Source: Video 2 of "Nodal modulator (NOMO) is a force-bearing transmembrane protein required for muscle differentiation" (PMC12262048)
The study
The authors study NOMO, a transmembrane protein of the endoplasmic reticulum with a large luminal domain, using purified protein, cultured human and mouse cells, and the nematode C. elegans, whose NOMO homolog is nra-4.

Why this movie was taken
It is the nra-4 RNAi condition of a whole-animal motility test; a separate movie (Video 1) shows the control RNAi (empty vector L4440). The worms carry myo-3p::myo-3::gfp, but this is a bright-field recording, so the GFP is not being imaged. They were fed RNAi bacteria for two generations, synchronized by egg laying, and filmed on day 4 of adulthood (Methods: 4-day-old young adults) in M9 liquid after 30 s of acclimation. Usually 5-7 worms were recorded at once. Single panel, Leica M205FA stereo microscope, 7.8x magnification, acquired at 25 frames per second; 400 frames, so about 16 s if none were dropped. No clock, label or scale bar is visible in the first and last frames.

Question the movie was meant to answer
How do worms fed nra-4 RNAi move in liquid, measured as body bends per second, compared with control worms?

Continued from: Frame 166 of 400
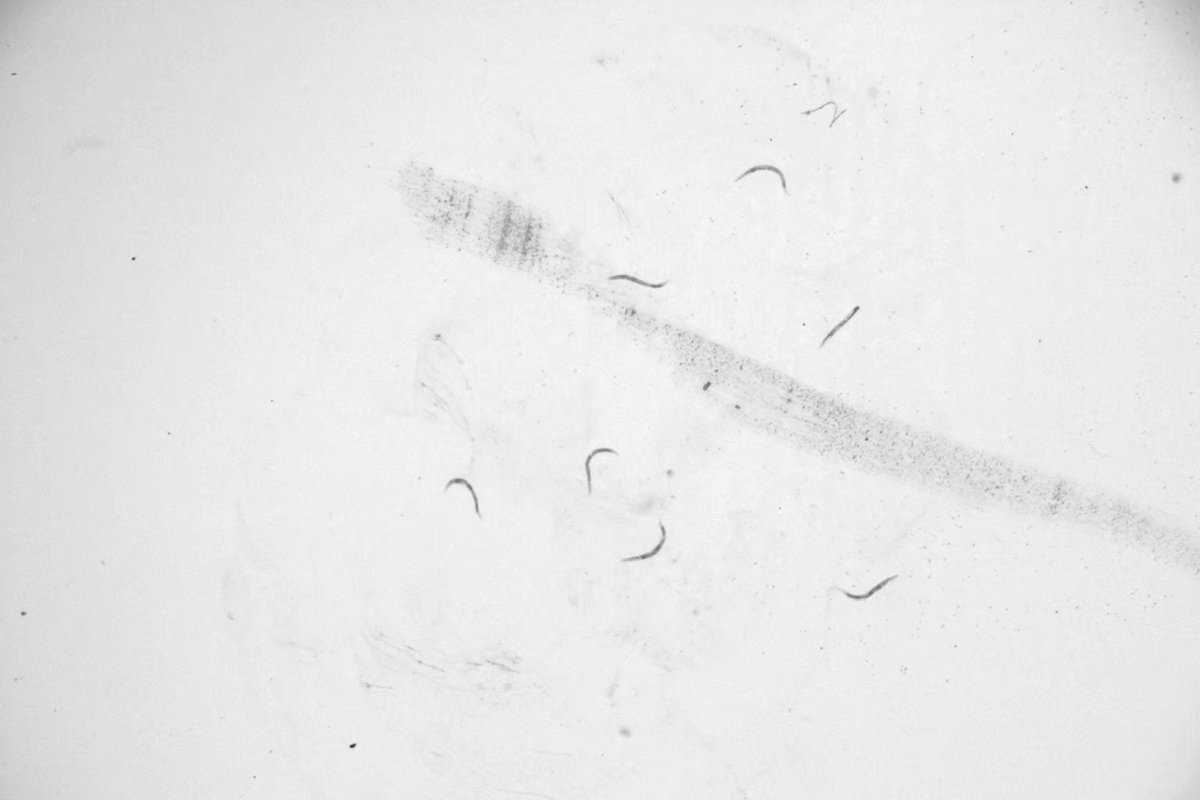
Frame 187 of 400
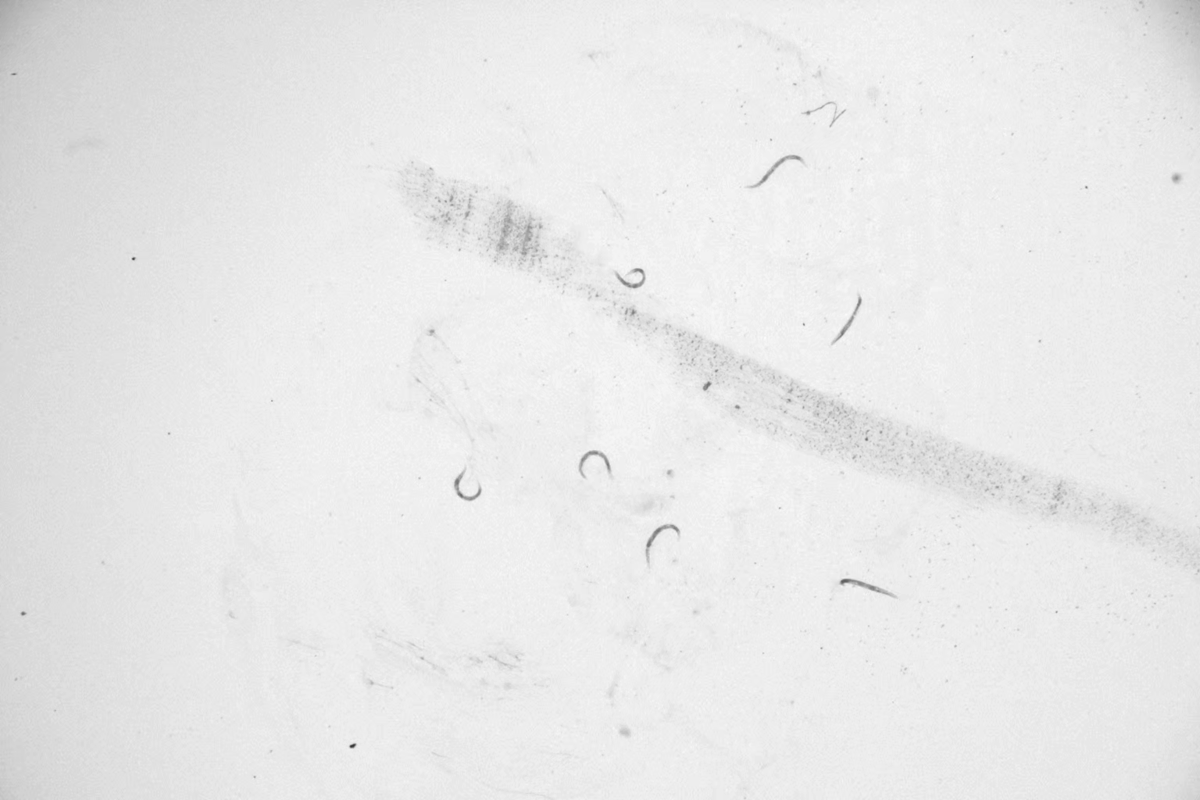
The motor circuit again splits the animals into steady alternators and one-sided benders. The left worm leaves its hook, passes through a shallow S within about 0.3 s, bends the other way and winds into a ring that stays closed for at least 0.28 s. As that hook was opposite to its previous curl, it has recoiled toward the earlier side, so one muscle side still gets the longer or stronger drive even though both engage.

The worm at the narrow part of the band bends, straightens and bends more deeply to the same side until it closes into a ring. The central worm opens from a near-ring, then re-bends on the same side along a rotated axis. Both skip a clear opposite bend, as in a turn, though altered cholinergic balance remains possible.

The neighbour just below the central worm swings evenly between sides, repeating both extremes after about 0.56 s (1.8 cycles per second), and the uppermost alternates at about 2.1. One-sided bouts could lower bend counts without slowing muscle itself.

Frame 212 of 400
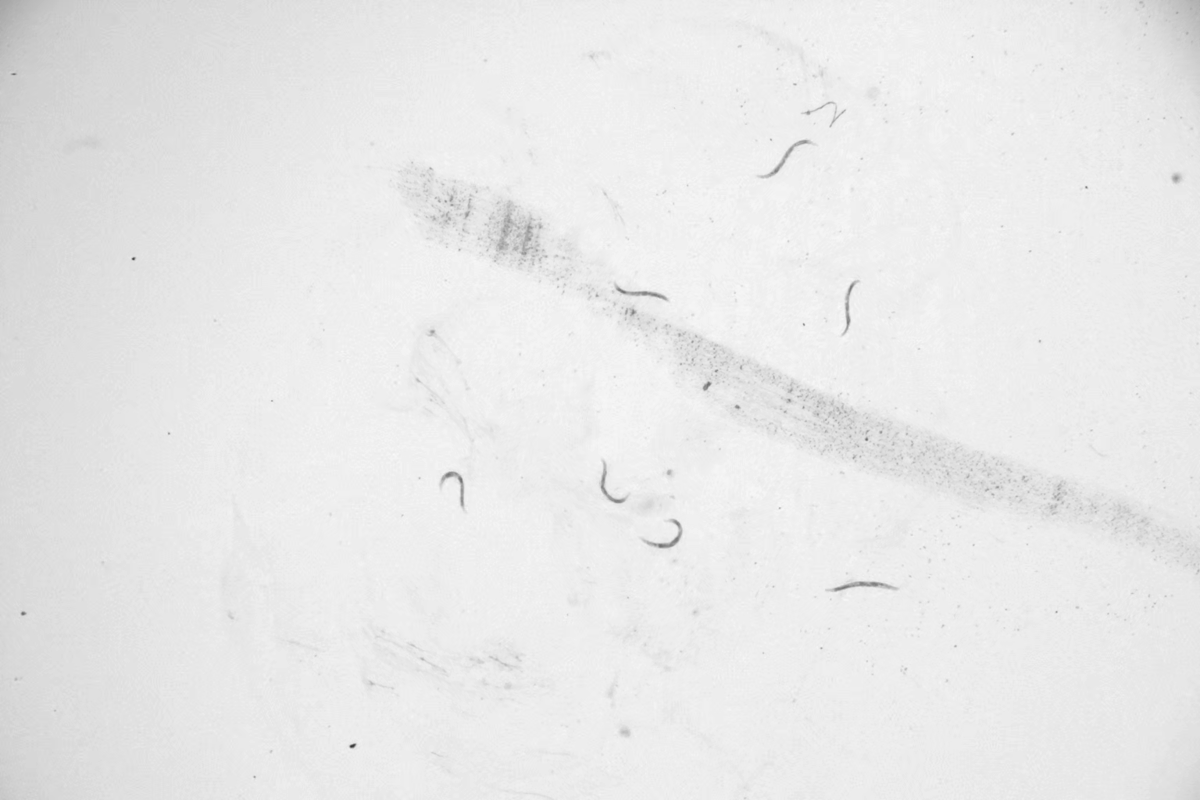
The motor circuit keeps several worms swinging both ways while the left worm again pauses in a coil. That worm opens its hook, bends apparently to the opposite side and winds into a ring within about 0.5 s; the ring stays closed for at least 0.36 s, then opens within 0.16 s. Since this coil forms on the other side from the last, my claim that one muscle side consistently gets stronger drive is weakened. A pause in the switching command, on either side, fits better; deliberate turning also remains possible.

The uppermost worm keeps near 2.1 cycles per second. The central worm, which had skipped an opposite bend, now bends clearly both ways, but it first folds into a hairpin, opens on a new axis and re-bends on the same side, so about 0.85 s passes before its next opposite bend. Its neighbour below bends more deeply than before and slows to about 0.65-0.7 s per cycle (1.5 per second). The worm at the narrow band uncoils and straightens, then bends again toward the same side, as in a turn. Irregular bouts therefore still look reversible, not like progressive muscle weakness.

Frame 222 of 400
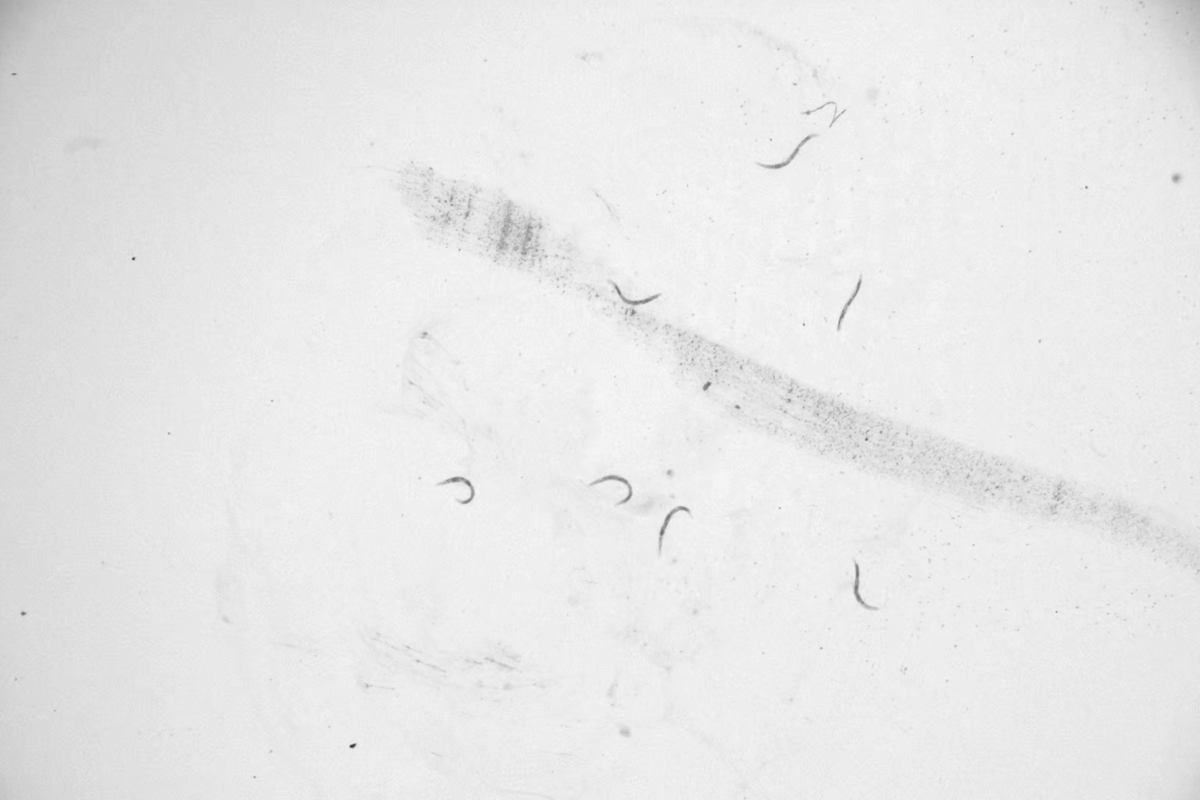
The motor circuit keeps alternating in most worms, but the left one still skips a switch. As its ring opens, its body straightens within about 0.15 s, makes almost no opposite bend and curls again on the same side over the next 0.3 s. Its muscle lets go fully between the two curls, so the missing step is again the change of side. The central worm opens from a deep C and forms the opposite C within 0.28 s, and its lower neighbour also reverses its bend. The uppermost worm bends both ways and returns to a similar S in about 0.44 s (near 2.3 cycles per second), its rhythm almost unchanged.

The lower-right worm folds from nearly straight into a hairpin, then opens within about 0.1 s along an axis swung by a large angle, strong support for curling as a turn. The worm at the narrow band only deepens one slow, shallow bend, and the one beyond it straightens and stays nearly straight for about 0.1 s. These lulls would lower bend counts, but only the control can show whether nra-4 RNAi makes them commoner.

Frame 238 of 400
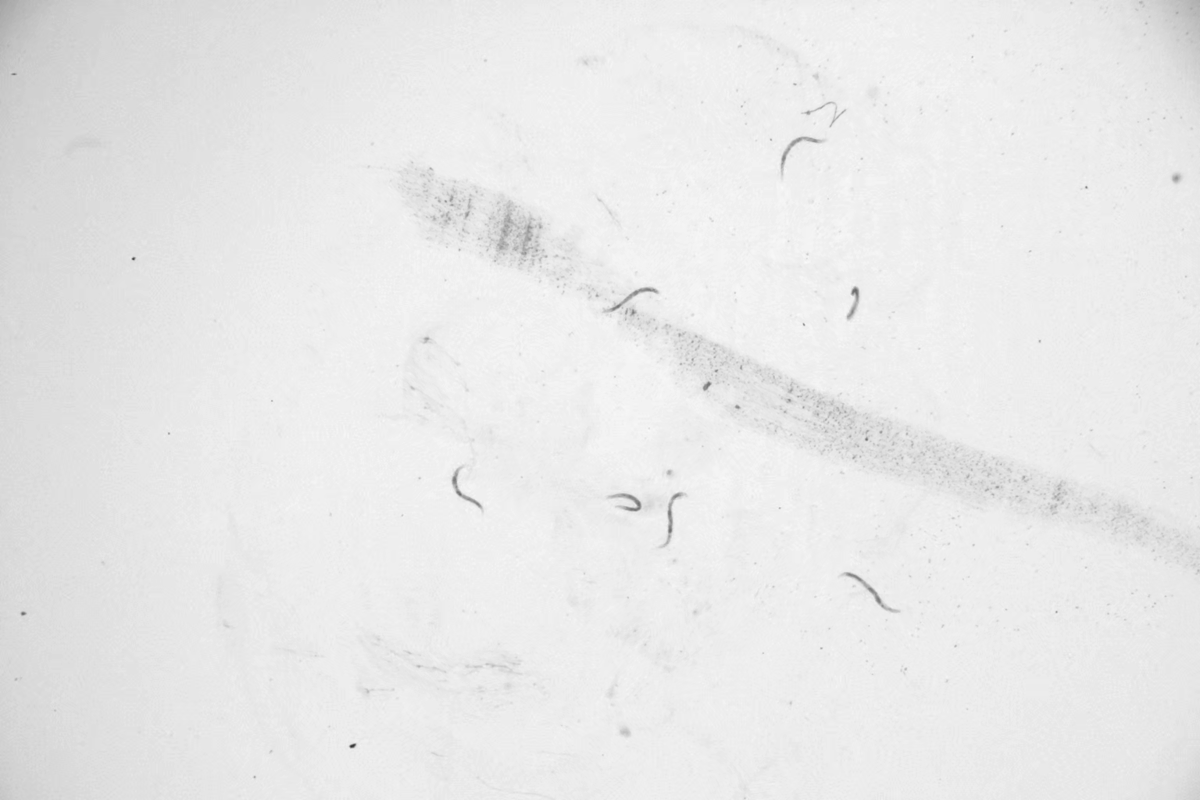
The motor circuit alternates muscle sides in at least six worms, and no coil becomes a long pause. The left worm closes into a ring for only about 0.1 s, opens to an S within a further 0.12 s and curves again. The worm at the narrow band, which was bending slowly, now swings to the opposite side, nearly closes into a ring and opens to an S within 0.2 s, so its earlier one-sidedness was temporary.

The uppermost and lower-right worms return to a similar bend after about 0.5 s (near 2 cycles per second). The central worm bends both ways and hooks back in about 0.64 s, while its neighbour holds a deep C for roughly 0.2 s, lengthening its cycle.

The worm beyond the band hooks, then looks straight but markedly shorter. It has probably rolled, so that it bends toward or away from the viewer; the straight lull I reported there may likewise have been hidden bending. Such rolling could make a bend count too low without any muscle or nerve defect.

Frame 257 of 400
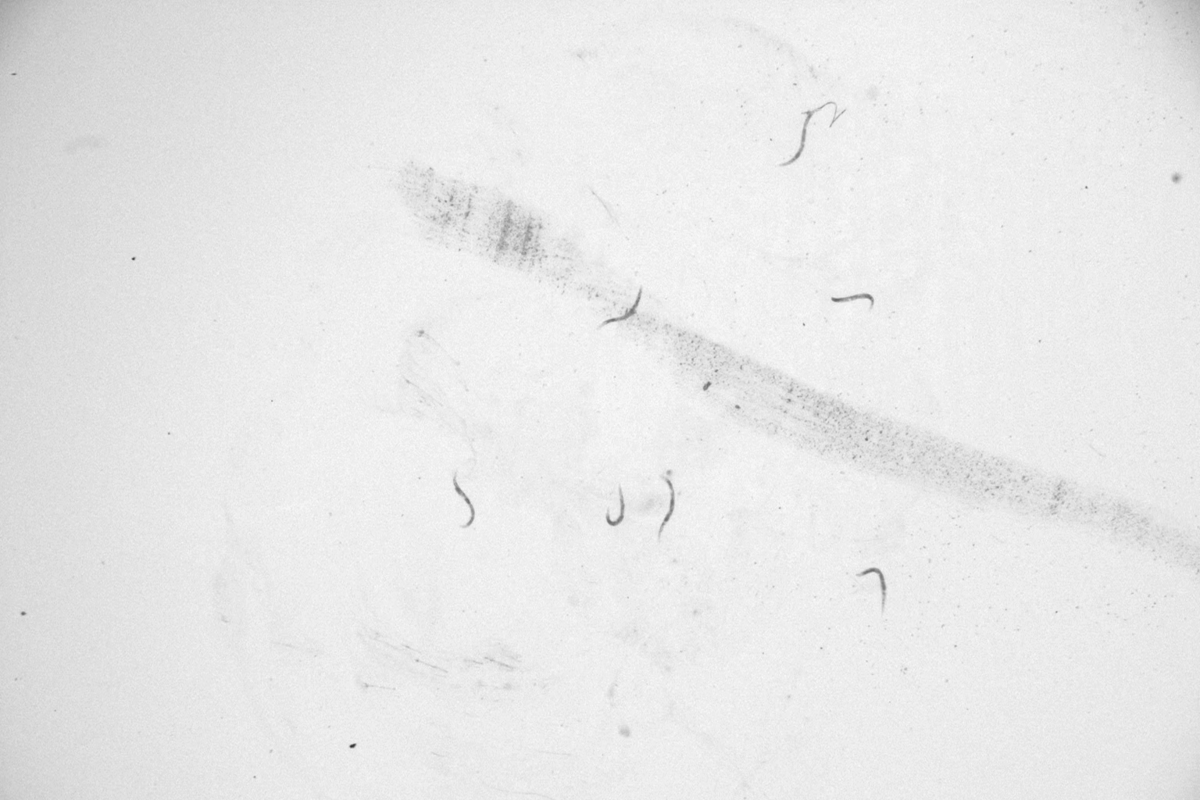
The motor circuit alternates body-wall muscle sides in most worms, and nothing here suggests progressive fatigue. The left worm, which stalled in coils earlier, curls from one side nearly into a ring on the other and returns to its first bend in about 0.6 s without a hold, so its pauses look intermittent. The worm at the narrow part of the band straightens for about 0.1 s, then makes a deep C and an opposite hook within 0.3 s. The uppermost worm and one of the central pair repeat a bend after about 0.5 s (near 1.9 cycles per second).

The worm beyond the band regains its full apparent length within 0.12 s, supporting my guess that it had rolled rather than shortened. It then curls tightly for at least 0.12 s and reopens roughly at right angles to its earlier axis, as in a turn. The other central worm also leaves its deep C on a rotated axis. Fast release persists after nra-4 RNAi, with turns probably interrupting the rhythm.

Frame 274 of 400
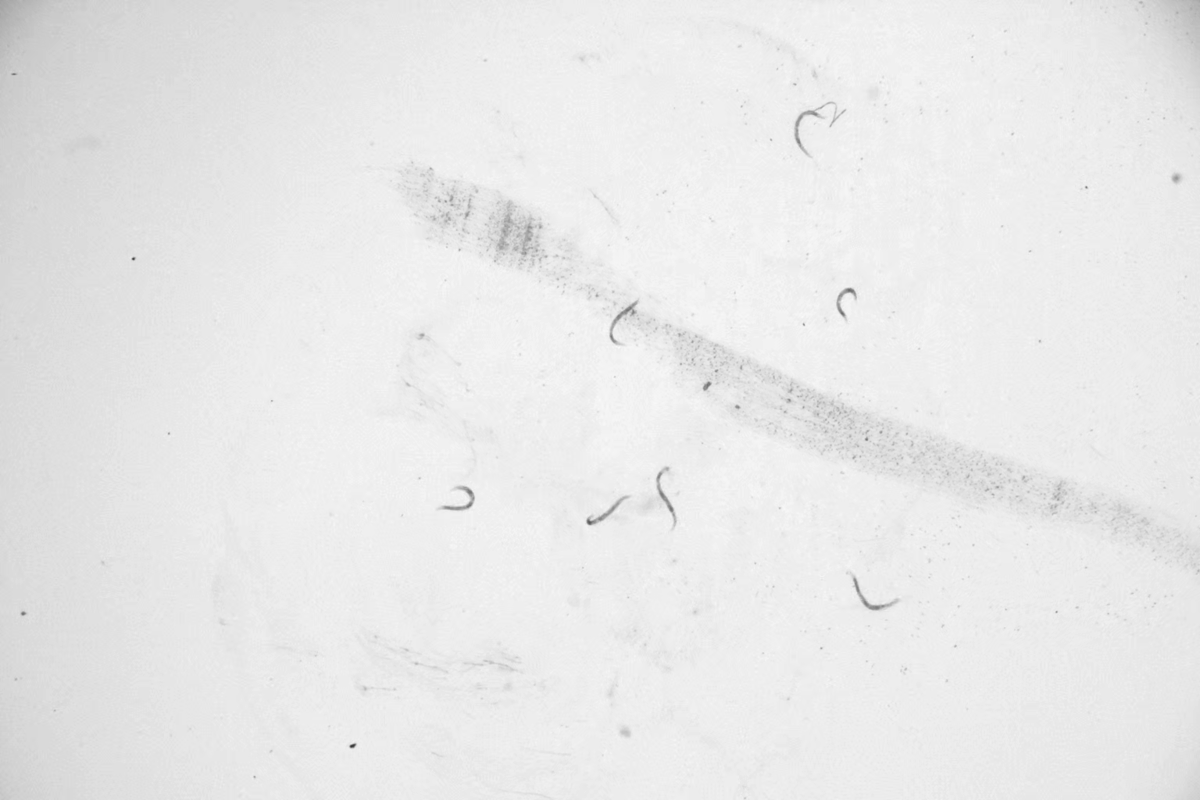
The motor circuit now drives a two-sided rhythm in five worms. The right member of the central pair, the lower-right worm and the uppermost one each repeat a bend after roughly 0.45-0.5 s (near 2.0-2.3 cycles per second), and the worm at the narrow part of the band after just under 0.6 s (about 1.7). The lower-right worm, which earlier folded into hairpins, alternates evenly here. The left member of the central pair leaves its hook on a rotated axis, swings shallowly and then makes one clear opposite bend, taking about 0.75 s over the cycle. Regular swimming thus resumes after likely turns, with muscle on both sides still contracting and relaxing quickly.

The other two worms lose time to curling. The left one winds from an S into a ring, keeps it nearly or fully closed for about 0.4 s and opens to a hook within 0.12 s. The worm beyond the band first bends both ways, then closes nearly into a ring and begins opening on a different axis, as in another turn. The holds remain brief and reversible, so they fit intermittent command pauses or turns better than failing muscle; their link to nra-4 RNAi is still open.

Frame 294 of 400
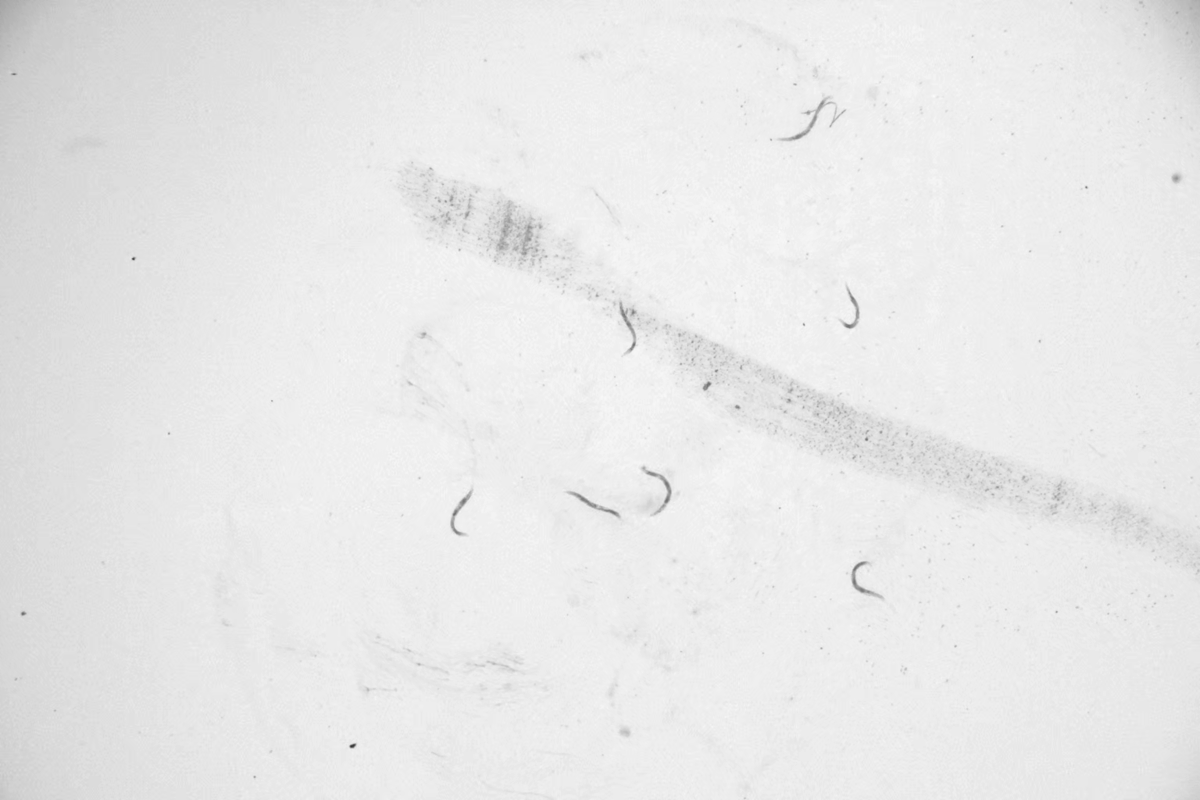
The motor circuit now gives the left worm its cleanest two-sided rhythm so far. It swings from hook to opposite C and repeats both within about 0.52 s (near 1.9 cycles per second) without closing into a ring. The animal that stalled most can therefore drive both muscle sides in step, which fits an intermittent lapse in switching better than lasting muscle damage.

The right worm of the central pair repeats both bends every 0.44 s (near 2.3 cycles per second), and the uppermost cycles in about 0.5 s. At the narrow part of the band, the worm leaves a deep C for faster, shallower bends, again linking small amplitude to speed.

The left worm of the pair folds into a tight loop, reopens on a rotated axis and bends little for about 0.25 s, probably a turn, perhaps with a roll. The worm beyond the band closes into a ring, then opens and bends the other way within 0.4 s. The lower-right worm deepens one C twice, with only straightening between. Muscle release stays quick; the control is still needed to judge rate.

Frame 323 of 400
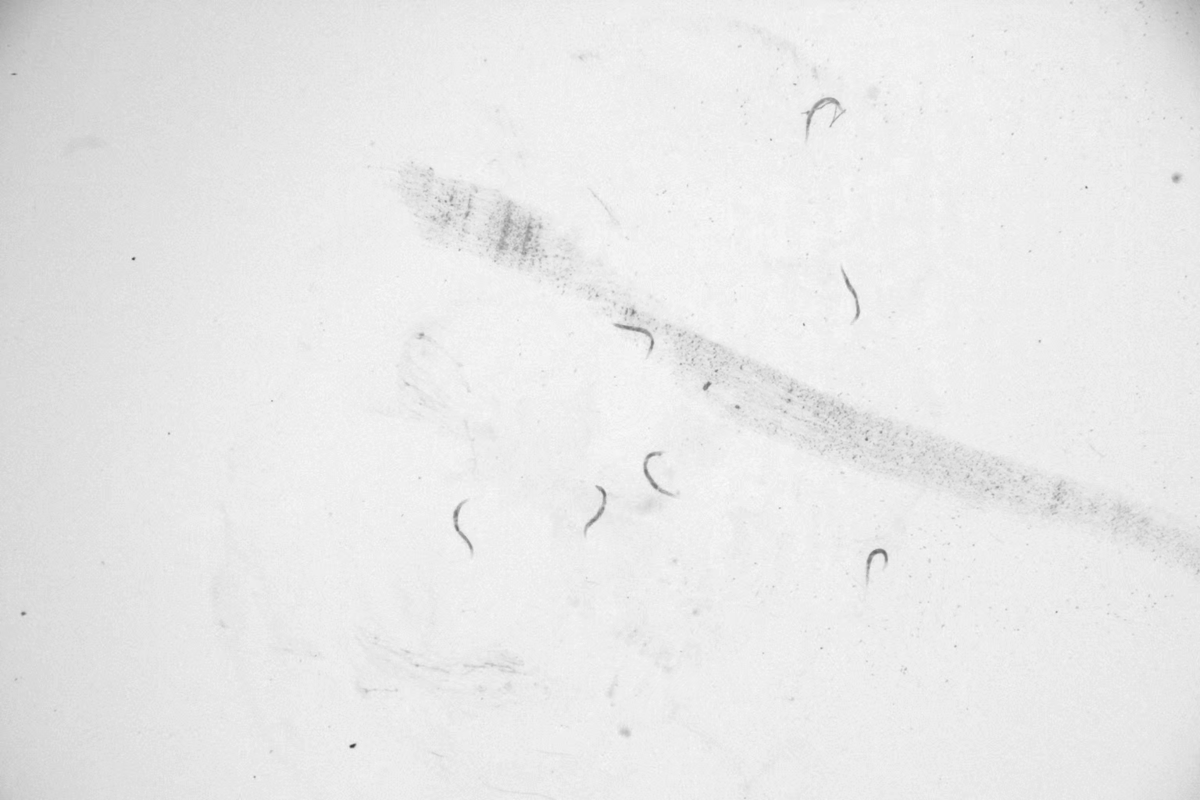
The motor circuit keeps the left worm alternating muscle sides for two more cycles, repeating hook and opposite C about every 0.52-0.56 s (near 1.9 cycles per second) without a coil. Over a second of regular switching in the animal that stalled most supports intermittent lapses over lasting muscle damage. The uppermost worm keeps a similar pace, and the right worm of the central pair averages about 2.1.

The pair's left worm regains a two-sided rhythm on its rotated axis, so its low-bending spell was temporary. The lower-right worm relaxes its C, curls again on the same side nearly into a ring for at least 0.16 s, then opens on a rotated axis, as in a turn.

The worm beyond the band bends shallowly and repeatedly looks short, then regains its length; it has probably rolled, hiding part of each bend. At the band's narrow part, the worm goes from shallow bends to a deep C and then an opposite hook. Muscle release still looks quick, without evident fatigue.

